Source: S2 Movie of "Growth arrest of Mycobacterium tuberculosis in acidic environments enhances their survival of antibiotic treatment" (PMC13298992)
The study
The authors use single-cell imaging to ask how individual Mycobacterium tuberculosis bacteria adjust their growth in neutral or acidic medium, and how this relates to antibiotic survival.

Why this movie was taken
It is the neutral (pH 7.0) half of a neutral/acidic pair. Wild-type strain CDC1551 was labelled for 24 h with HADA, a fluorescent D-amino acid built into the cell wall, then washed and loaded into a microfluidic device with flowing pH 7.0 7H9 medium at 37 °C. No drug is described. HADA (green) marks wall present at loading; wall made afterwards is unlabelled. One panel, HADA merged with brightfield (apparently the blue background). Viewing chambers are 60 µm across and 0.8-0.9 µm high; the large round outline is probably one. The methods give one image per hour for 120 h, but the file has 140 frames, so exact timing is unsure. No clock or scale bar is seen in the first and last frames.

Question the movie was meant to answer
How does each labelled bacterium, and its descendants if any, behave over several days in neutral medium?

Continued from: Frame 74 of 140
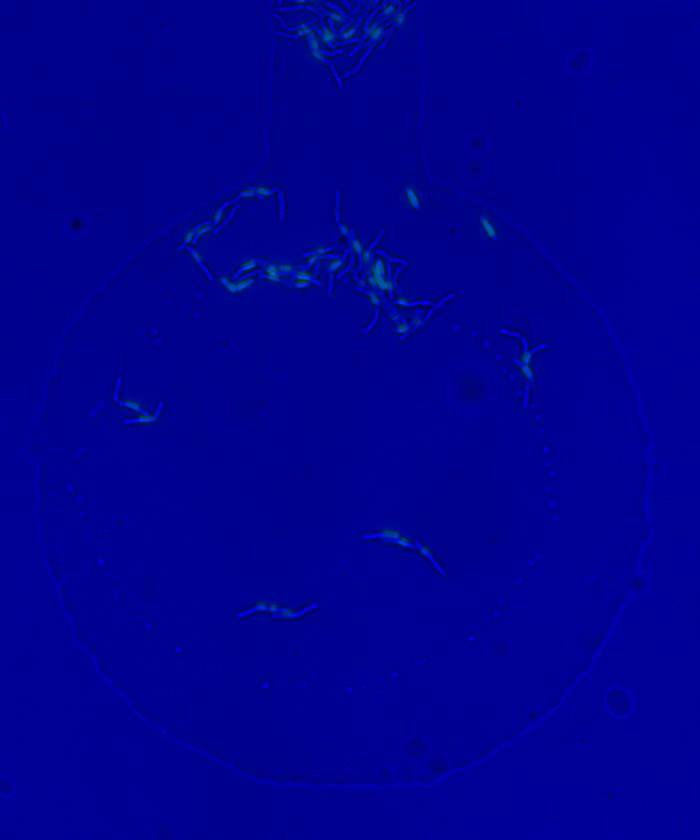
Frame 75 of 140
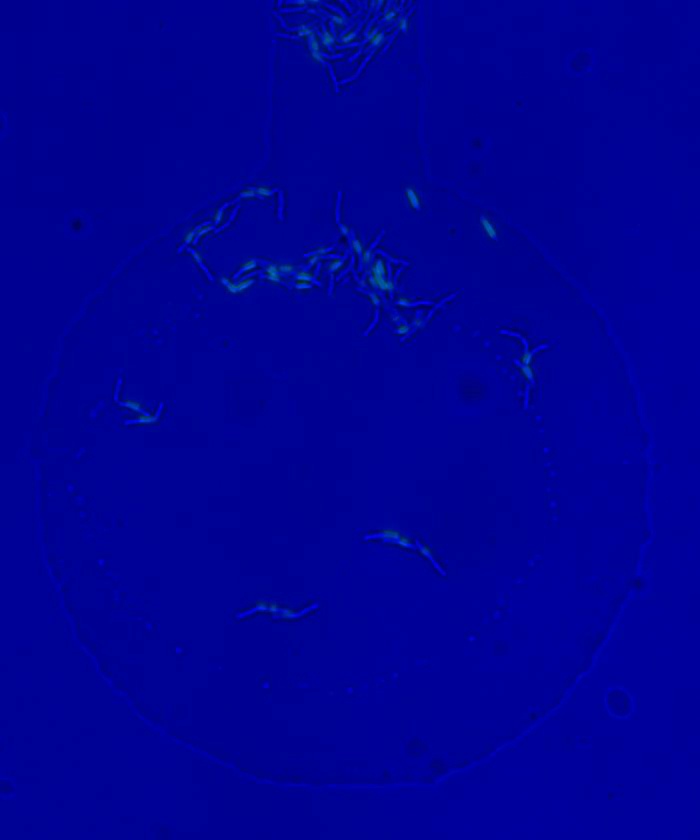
The bacteria packed in the inlet channel show the only shift beyond measurement noise: the cluster moved another 0.3 µm or so toward the chamber, a second step like the one before. The resident cells did not move, so this is real advance. At its front, the two unlabelled cells closed toward each other until they met in a V, as loosely held rods would when pushed from behind. One pole adding wall at the rates seen earlier would gain less than this in one frame, so the combined elongation of the crowded cells probably drives it, though flow or slipping adhesion could also contribute.

Elsewhere the bacteria show no resolvable growth. The floor rod keeps its length, its HADA-marked segments and its unlabelled ends; its outline is only crisper because the focus is sharper. The inlet-wall cell's end arm is close to a right angle and its swing has nearly stopped, and the left-edge pair keeps its bends. The two inlet rods remain labelled end to end, without new tips or gaps.

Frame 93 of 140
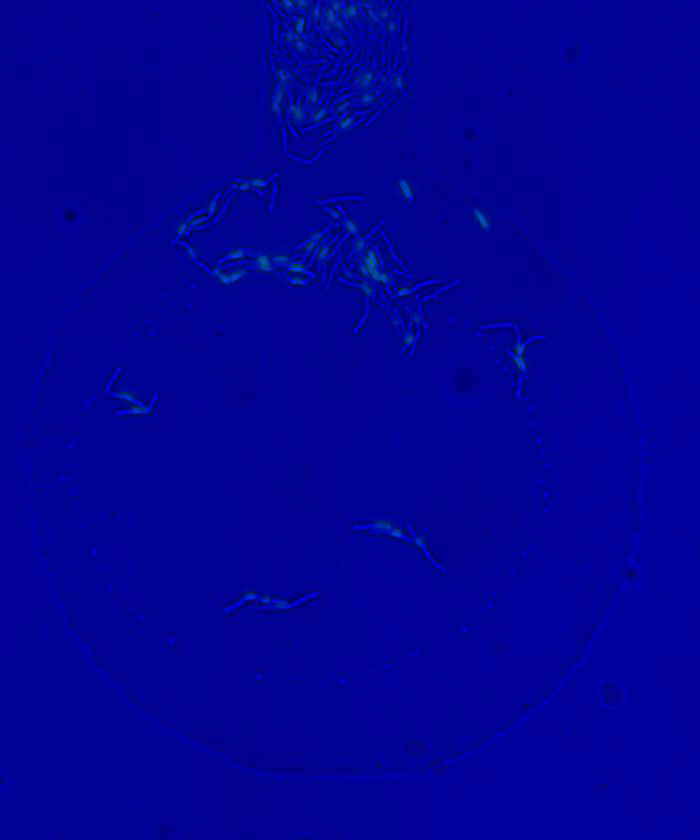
The bacteria's growth is now most visible as collective expansion. The mass in the inlet channel advanced steadily, by about 7-8 µm, faster than before, and became a dense pack of mostly unlabelled cells with scattered HADA-marked remnants. Many elongating cells probably push together there, including cells that move into view from farther up the channel, where their growth cannot be followed.

New poles are maturing. On the central pair, a septum-derived pole now projects clearly past the lower hinge, and the floor rod's sisters lie side by side over a longer stretch of midcell. The inlet-wall cell's swung arm also gained a short stub beyond its bend, supporting the earlier guess that a hidden septum gave way there.

Growth stays uneven: the floor rod gained about 1-1.5 µm in outer span. The rod beside the posts gained similarly at its upper tip, which bent to a sharper elbow, while its lower tip barely advanced. In the bundle, a largely unlabelled arm swung to lie crosswise, possibly after septal rupture.

The two inlet rods still show no growth, consistent with lasting arrest or death.

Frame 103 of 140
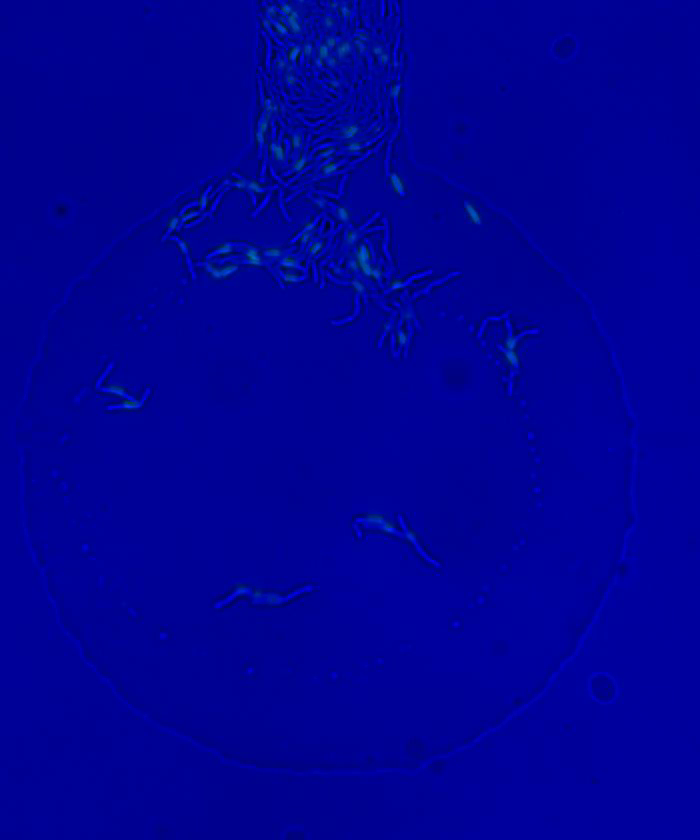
Several growing bacteria probably completed another division within wall made after loading. The central pair's outer unlabelled arm was straight through frame 96, had folded into a tight hook by frame 97, then held that shape. The arm has no neighbour or post to push against, so a hidden septum giving way is more likely than crowding. The hooked segment is only about 1.5-2 µm long, so buckling or local adhesion is not excluded.

The bends cluster in time. One arm of the wall-side chain swung away from the bundle at frame 96, and the upper arm of the rod beside the posts bent over frames 97-100 as its tip lay against a post. The chamber's position and focus also shifted around these frames, so one mechanical jolt may have released several joints already weakened by septation. An unlabelled arm in the bundle bent a few frames later.

The inlet-channel pack advanced about 5-6 µm into the chamber mouth and reached the resident cells, probably driven by combined elongation. Its unlabelled cells now lie against one of the two inlet rods; that contact should not be mistaken for regrowth, because both rods keep their labelled length. The floor rod gained little.

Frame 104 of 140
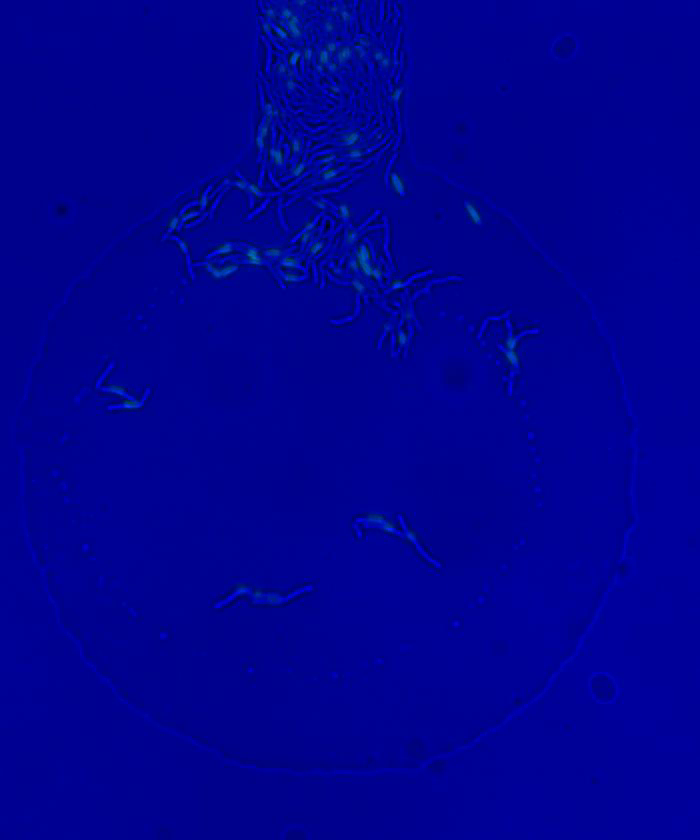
The packed bacteria in the inlet channel are still being driven toward the chamber, most likely by the combined elongation of many confined cells. HADA-marked remnants deep in the pack and near the mouth moved forward together by about 0.5-0.7 µm, matching the average pace of the preceding interval, so the advance looks steady rather than a surge. The unlabelled cells at the front shifted and turned by a similar or slightly greater distance, as expected where rods leave the confining walls. Flow or new arrivals could contribute, but the resident bundle just ahead barely moved, so the pack is probably filling gaps before it pushes its neighbours.

In that bundle, one outward unlabelled arm now lies flatter toward its tip, perhaps an early bend, though one frame cannot separate septal failure from jostling. The central pair keeps its hook, the floor rod shows no resolvable growth, and both inlet rods remain unchanged.

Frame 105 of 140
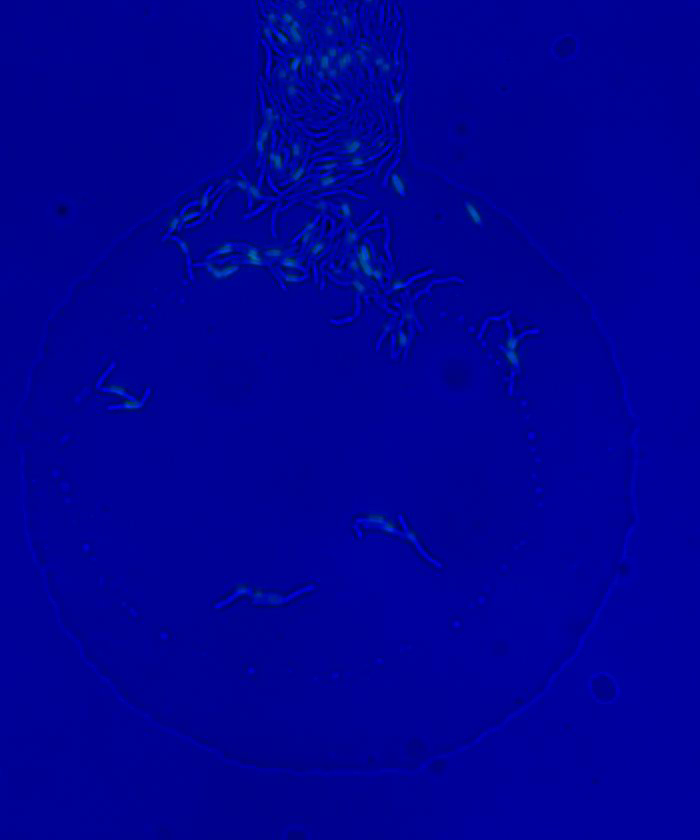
The packed bacteria in the inlet channel keep moving toward the chamber at about the same pace, most likely pushed by their combined elongation. HADA-marked remnants within the pack advanced together by another 0.5 µm or so, while labelled cells in the resident bundle just ahead hardly moved. This second similar step supports the idea that the pack is still closing gaps at the mouth rather than driving its neighbours forward. One unlabelled cell at the front appears to have swung sideways, as a loosely held rod would when jostled, though crowding makes its identity uncertain.

The isolated bacteria show no resolvable division or bending. The central pair keeps its hook and side stub, and the rod beside the posts keeps its elbow. The floor rod's unlabelled tip reaches perhaps 0.3-0.4 µm farther, but sharper focus could account for that. Both inlet rods remain labelled and unchanged.

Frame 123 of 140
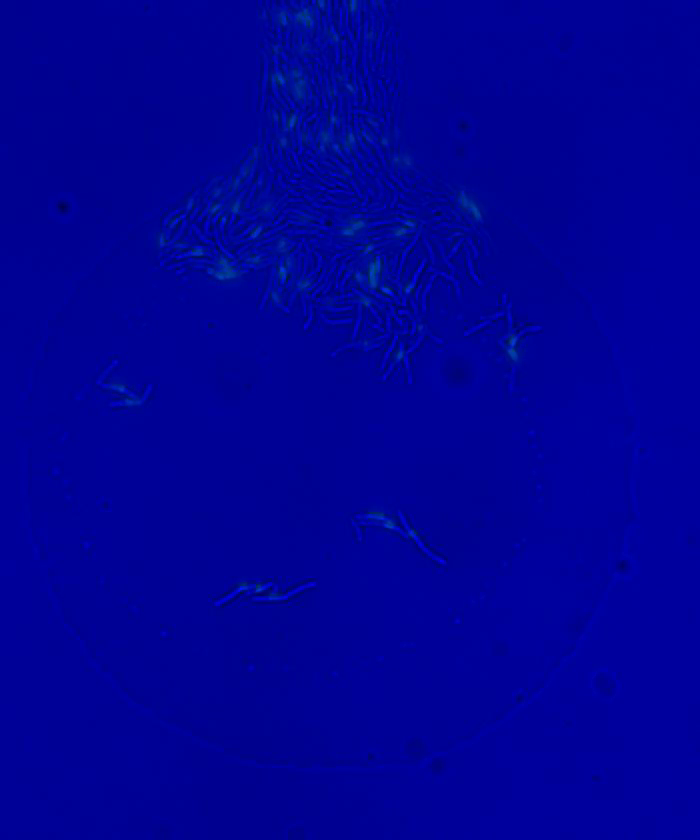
The packed bacteria have filled the gap at the chamber mouth and merged with the residents into one mostly unlabelled microcolony, probably driven by combined elongation and division. HADA-marked cells in the resident bundle stayed put until about frame 111, then moved roughly 2 µm into the chamber as the gap closed. This supports the earlier idea that the pack would fill spaces before pushing its neighbours.

The inlet rod touching the pack was carried sideways by about 6-7 µm until it lay beside the second, which stayed in place. Neither visibly grew, so the first was displaced passively.

Among isolated cells, the upper arm of the rod beside the posts sends a straight unlabelled tip about 2 µm beyond its elbow, supporting division there. In the floor rod, whose sisters already overlapped at midcell, the middle of the three labelled daughters now lifts away from its lower neighbour, as expected if its septal joints have separated; the outer span hardly changes. HADA looks dimmer and blurrier even on nongrowing rods, so that loss is not evidence of dilution by growth.

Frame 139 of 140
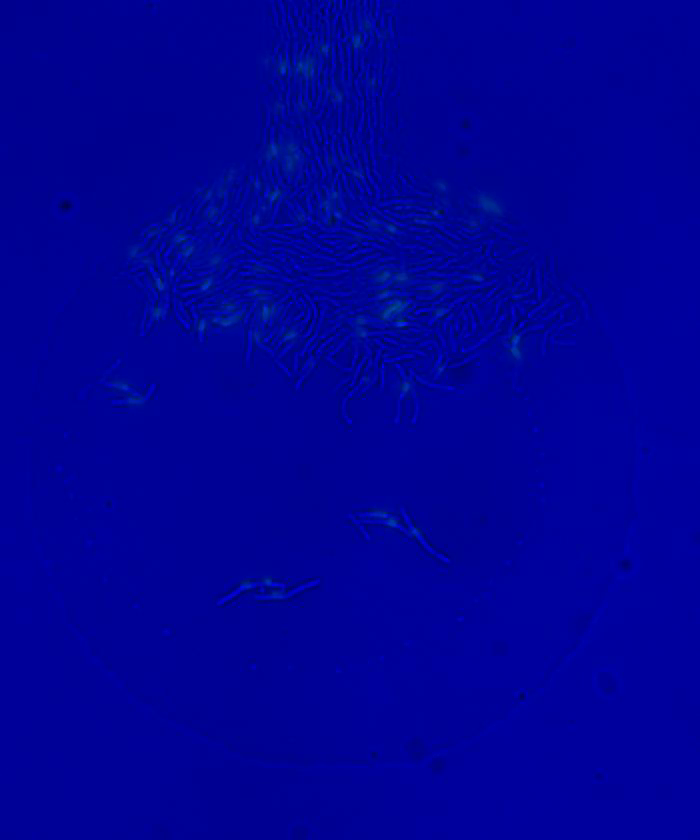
The packed bacteria are now pushing their neighbours, because there is little space left to fill. HADA-marked cells deep in the channel advanced about 6-7 µm at a roughly steady 0.4 µm per frame, while those in the resident bundle moved about 4-5 µm into the chamber. The unlabelled front spread sideways, mainly past the two inlet rods, and around the rod beside the posts, whose labelled core stayed anchored. Cells lie parallel in the channel but crosswise beyond its mouth, probably because compression by growing cells behind turns stiff rods across the push.

The isolated cells grew less visibly. In the floor rod, the middle daughter's labelled segment shifted about 0.8 µm past its lower sister within a few frames, with no change in outer span. That move was too fast for polar growth, so a daughter probably slipped free. The central pair's hooked segment lengthened slightly, which fits a growing daughter better than a buckled arm.

The two inlet rods moved about 2 µm with the pack without visible growth, consistent with lasting arrest or death among dividing relatives.

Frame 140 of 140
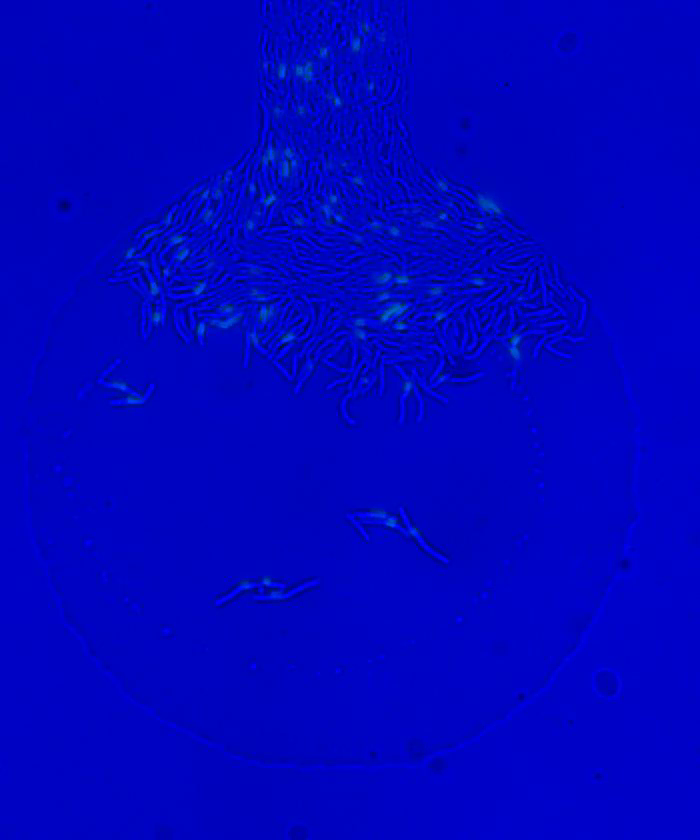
The packed bacteria keep pressing into the chamber, most likely through combined elongation. HADA-marked remnants in the channel moved forward together by about 0.4 µm, while those in the resident bundle shifted by about 0.2-0.4 µm, partly sideways on the side away from the inlet rods. The push is therefore passed on to the residents and partly absorbed by cells sliding and spreading at the mouth. Sharper focus and brighter illumination reveal unlabelled cells along the channel walls and chamber shoulders, so the fuller pack is not a burst of growth. HADA remnants are also crisper, showing that part of the recent dimming was optical.

The floor rod and central pair show no resolvable growth, and the two inlet rods still lack visible growth.

By the end, most followed bacteria have resumed polar growth and division in neutral medium, at unequal rates. Old wall persists as short HADA-marked segments among largely unlabelled descendants, while a few cells stayed arrested or dead; this movie cannot separate those states.

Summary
*M. tuberculosis* cells elongate by inserting new wall at their poles, while inherited, HADA-marked wall stays in place. By frame 19 (about 18 h if imaging was hourly, which is uncertain) most cells had unlabelled tips, often at both ends, and several had midcell gaps. By frame 31 hinged sister pairs were common, and one sister of the central pair had already begun a second septum. Growth first favoured the poles inherited from the mother. Septum-derived poles lagged, then extended past their sisters, clearly by frame 59. A further break through labelled wall in the floor rod at about frame 65, and sharp bends in unlabelled arms between frames 59 and 103, point to more divisions. Some bends clustered near frames 96-98, when the chamber also shifted, so a jolt may have opened weakened joints. A labelled pair in the inlet channel, present from the start, grew and was joined by cells advancing from farther up the channel. That group became a dense pack, reached the residents by about frame 103 and merged with them by frame 123. By frame 140 mostly unlabelled cells filled the upper chamber. Two rods beside the inlet stayed labelled nearly end to end and did not visibly grow. Their HADA also faded, to about half by frame 103, so dimming alone is not dilution.

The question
Partly. Most bacteria that could be followed resumed polar growth and divided in neutral medium, unequally and out of step. Their old wall survives as short labelled segments between unlabelled lengths. Frames 1, 19 and 31 show early growth and division; frames 59, 73 and 103 show new-pole growth and later divisions. Two inlet rods showed no growth through frame 140, and a short labelled V pair barely grew while it could be followed, though arrest and death look alike here. Complete lineages cannot be read: cells from beyond the view mix with local descendants, crowding hides individuals after about frame 103, and septa within unlabelled wall are invisible. One chamber without a clock gives no reliable rates, and the acidic comparison is not shown.

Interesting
1. Isolated cells nearly stopped lengthening late. The floor rod gained about 7 µm in span by frame 93 but spans about 10 µm in both frames 103 and 140, and the left-edge pair barely changes, while the pack expands. Overlapping inner growth hides some gain. Local nutrients, cumulative light damage or a benefit of crowding could explain it. I am fairly sure of the slowdown, unsure of its cause. Vary light dose, medium supply and cell density.

2. Septum-derived poles start late, then side stubs slide past the sister. In other work new poles of *M. tuberculosis* also begin slowly, and in *M. smegmatis* freeing siblings from each other did not remove the lag (PMC6978421), so assembling elongation machinery is a likelier cause than waiting for separation. I am confident of the lag, not the cause. Image a tagged polar organiser such as Wag31 with a septal marker and a second-colour D-amino acid pulse.

3. The two inlet rods took up HADA before loading yet never grew. They could be dormant, injured or dead; wall remodelling can label without growth. Their labelled lengths stayed constant, so the lack of growth is clear, their state unknown. Add a viability dye or inducible reporter, then prolong recovery.

